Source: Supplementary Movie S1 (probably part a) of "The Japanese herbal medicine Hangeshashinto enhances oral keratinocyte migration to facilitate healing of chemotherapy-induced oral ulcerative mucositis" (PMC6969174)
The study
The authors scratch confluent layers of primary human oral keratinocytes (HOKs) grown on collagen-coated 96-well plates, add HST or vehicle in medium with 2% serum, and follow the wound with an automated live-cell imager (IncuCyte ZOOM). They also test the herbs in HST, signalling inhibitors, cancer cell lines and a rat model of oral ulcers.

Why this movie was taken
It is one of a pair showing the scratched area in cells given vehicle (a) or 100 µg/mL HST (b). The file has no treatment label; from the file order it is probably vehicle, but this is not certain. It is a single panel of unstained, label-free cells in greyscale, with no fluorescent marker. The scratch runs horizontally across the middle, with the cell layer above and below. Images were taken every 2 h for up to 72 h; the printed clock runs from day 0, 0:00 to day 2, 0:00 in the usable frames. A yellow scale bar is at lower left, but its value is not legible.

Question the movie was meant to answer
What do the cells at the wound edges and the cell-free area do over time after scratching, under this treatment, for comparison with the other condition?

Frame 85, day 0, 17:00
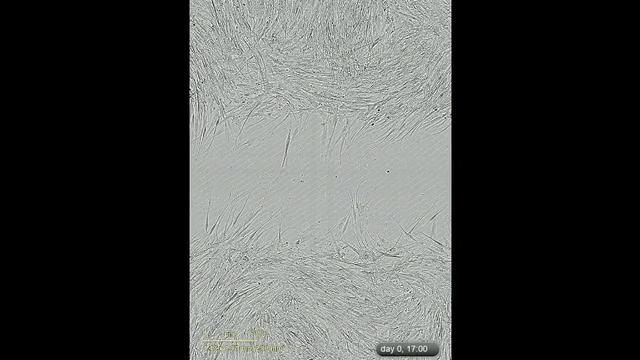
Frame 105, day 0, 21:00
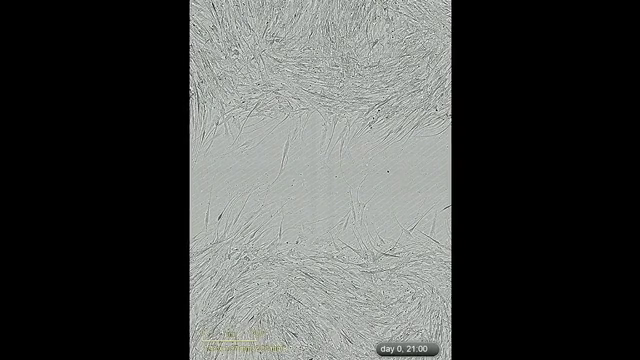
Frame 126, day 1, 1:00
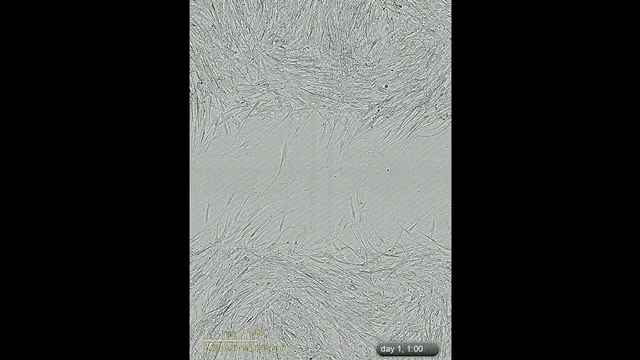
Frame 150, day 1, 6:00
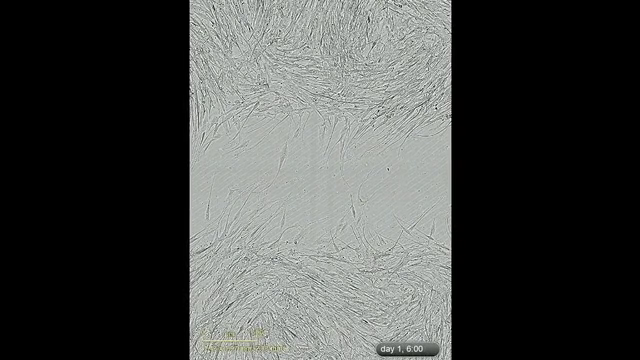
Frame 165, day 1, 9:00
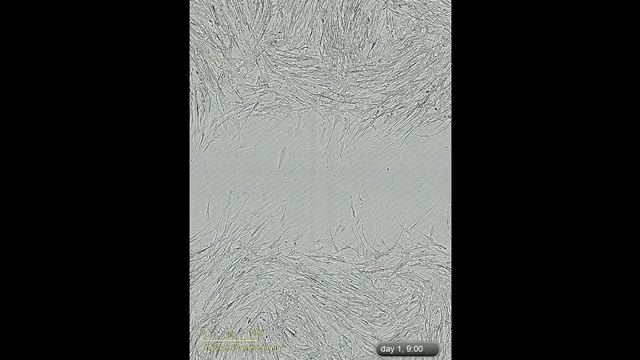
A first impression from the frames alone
Invasion stalls near 40% cover although free collagen remains and cells keep long processes extended. Seen: cells gain about 2% of the gap per hour until about 12:00, slow by 17:00-21:00, then stay near 38-41% for more than a day. Leaders neither withdraw as a group nor advance, and many keep outward processes. Known: closure usually continues while a free edge and migration signals persist. The paired movie keeps closing over the same hours, so culture age alone does not force the stop. Inference: something needed for the next step is lost, such as growth-factor drive, adhesion turnover, follower supply or cell health. If this is vehicle, HST may remove a stop as well as raise early speed.

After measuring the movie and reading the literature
Untreated wound stops closing at 40 percent
In one scratched sheet of untreated mouth cells in low-serum medium, net closure stopped within about a day with roughly 60% of the gap still bare, while the cell layer behind the edge also became nearly still; the paper's own graph already shows the stop.

What is untested comes first: no rescue with serum or EGF, no signalling readout and no death marker exists for these wells, and only one vehicle well was filmed. The stop can be described, but its cause can only be inferred.

The stop is real in that well. Mouth keratinocytes covered 28% of the scratch by 12 h and 38% by 21 h, then stayed at 39-41% to 48 h, in a movie without splices or meaningful drift. The plateau appears at all three thresholds, at 31-50%. The same measure sees the HST well reach 90% by 21 h. The plateau is a balance, not a frozen line: of 20 strips of margin, 9 hold still, 7 gain and 4 lose cover after 21 h.

The layer behind the edge also becomes still. From 15 h on, at most 5 of 77 blocks moved over 0.6 pixel in 3 h; over 30-42 h, 2 of 69 moved more than 2 pixels. This speaks against a fault confined to leaders at the edge. My noise control limits the comparison: poor image matching alone creates apparent motion, so speeds in the early frames and in the HST well are not reliable. At equal image sharpness the HST layer does rearrange more, with a 4 h pattern correlation of 0.27-0.34 against 0.65-0.76. The vehicle layer looks thinner late on, but my bare-patch measure did not show it.

The likely explanation is weak support after the change from 10 to 2% serum, declining health, or both. HST raises viability and phospho-ERK, and starvation slows wound closure by dermal fibroblasts. Against serum alone, the paper's vehicle wells in Fig. 4 keep closing to 72 h in all four panels. Against viability alone, 10 ug/mL HST raises cover without raising viability.

The source paper already plots the stop. Fig. 1a appears to show this well, and Fig. 1b gives vehicle cover of about 21, 19 and 14% at 24, 48 and 72 h. Vehicle is flat in all seven panels of Fig. 2. The passages read do not discuss it. The suggestion that HST removes a separate stop is not shown: HST is faster from the start, and the 100 ug/mL curve also levels off, near 55%.

What remains beyond the paper is the hourly timing and the late stillness of the layer in one well. Replicate wells, a serum or EGF change at 15-24 h and a death marker would be needed. The observation stands; its novelty is low.

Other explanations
1. Edge-only failure (leader adhesion or follower supply at the margin): the layer far from the edge is also still, so an edge-only cause is unlikely; adhesion not imaged; about 10%. 2. Crowding or jamming: would still the layer, but gives no reason for cells beside free collagen to stop; density was not measured; about 10%. 3. Scratch-damaged collagen or poor surface in this well: the paired well is crossed, but one well cannot exclude it, and it would not still the distant layer; about 5%. 4. Batch or plate condition (cells, confluence): the Fig. 1/2 against Fig. 4 difference supports some such factor; about 10% as sole cause, and it may underlie the main explanation. 5. Imaging artefact: rejected. 6. HST removes a separate stop: not shown. HST already raises early rate (4.36 against 2.44 %/h), and in Fig. 1b 100 ug/mL is itself flat at about 55% from 48 to 72 h.

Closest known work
Nearest: PMC6969174 (source, opened), which plots the same stop as averaged curves at 24 h steps. Left as new: hourly timing and late stillness of the layer, from one well. PMC8822321 (opened passages): same laboratory and assay; HST raises phospho-ERK and CXCL12 over vehicle at 48 h; no vehicle stop described in passages read. PMC7529912 (opened passages): serum starvation cuts dermal fibroblast closure at 20 h from 89 to 64% and speed from 28 to 11 um/h; same direction, different cells, no lasting stop at 40%. PMC4633615 (opened passages): untreated primary skin keratinocytes close about 75% by 18 h. PMC10514857 (opened passages): scratch assay with minimum growth factors for survival. PMC8698951 (opened): nothing on a plateau found. PMC6764804 (abstract only): immobilised EGF and persistent HaCaT migration.

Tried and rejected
First segmentation merged the field into the gap; discarded. Whole-pixel hourly matching was dominated by rounding and jitter; replaced by 3 h sub-pixel matching with median shift removed. This also removes any motion shared by all blocks. Noise control showed that low correlation inflates displacement, so I withdrew the absolute early and HST speeds and the claim that slowing clearly precedes deterioration. A 1.5 px per axis synthetic warp was recovered only as a median of 1.0 px after shift removal. Bare-patch measure negative and never validated. Dark-pixel rise is not specific to vehicle. 'The paired movie keeps closing over the same hours' holds only until about 27-30 h, when it is nearly full.

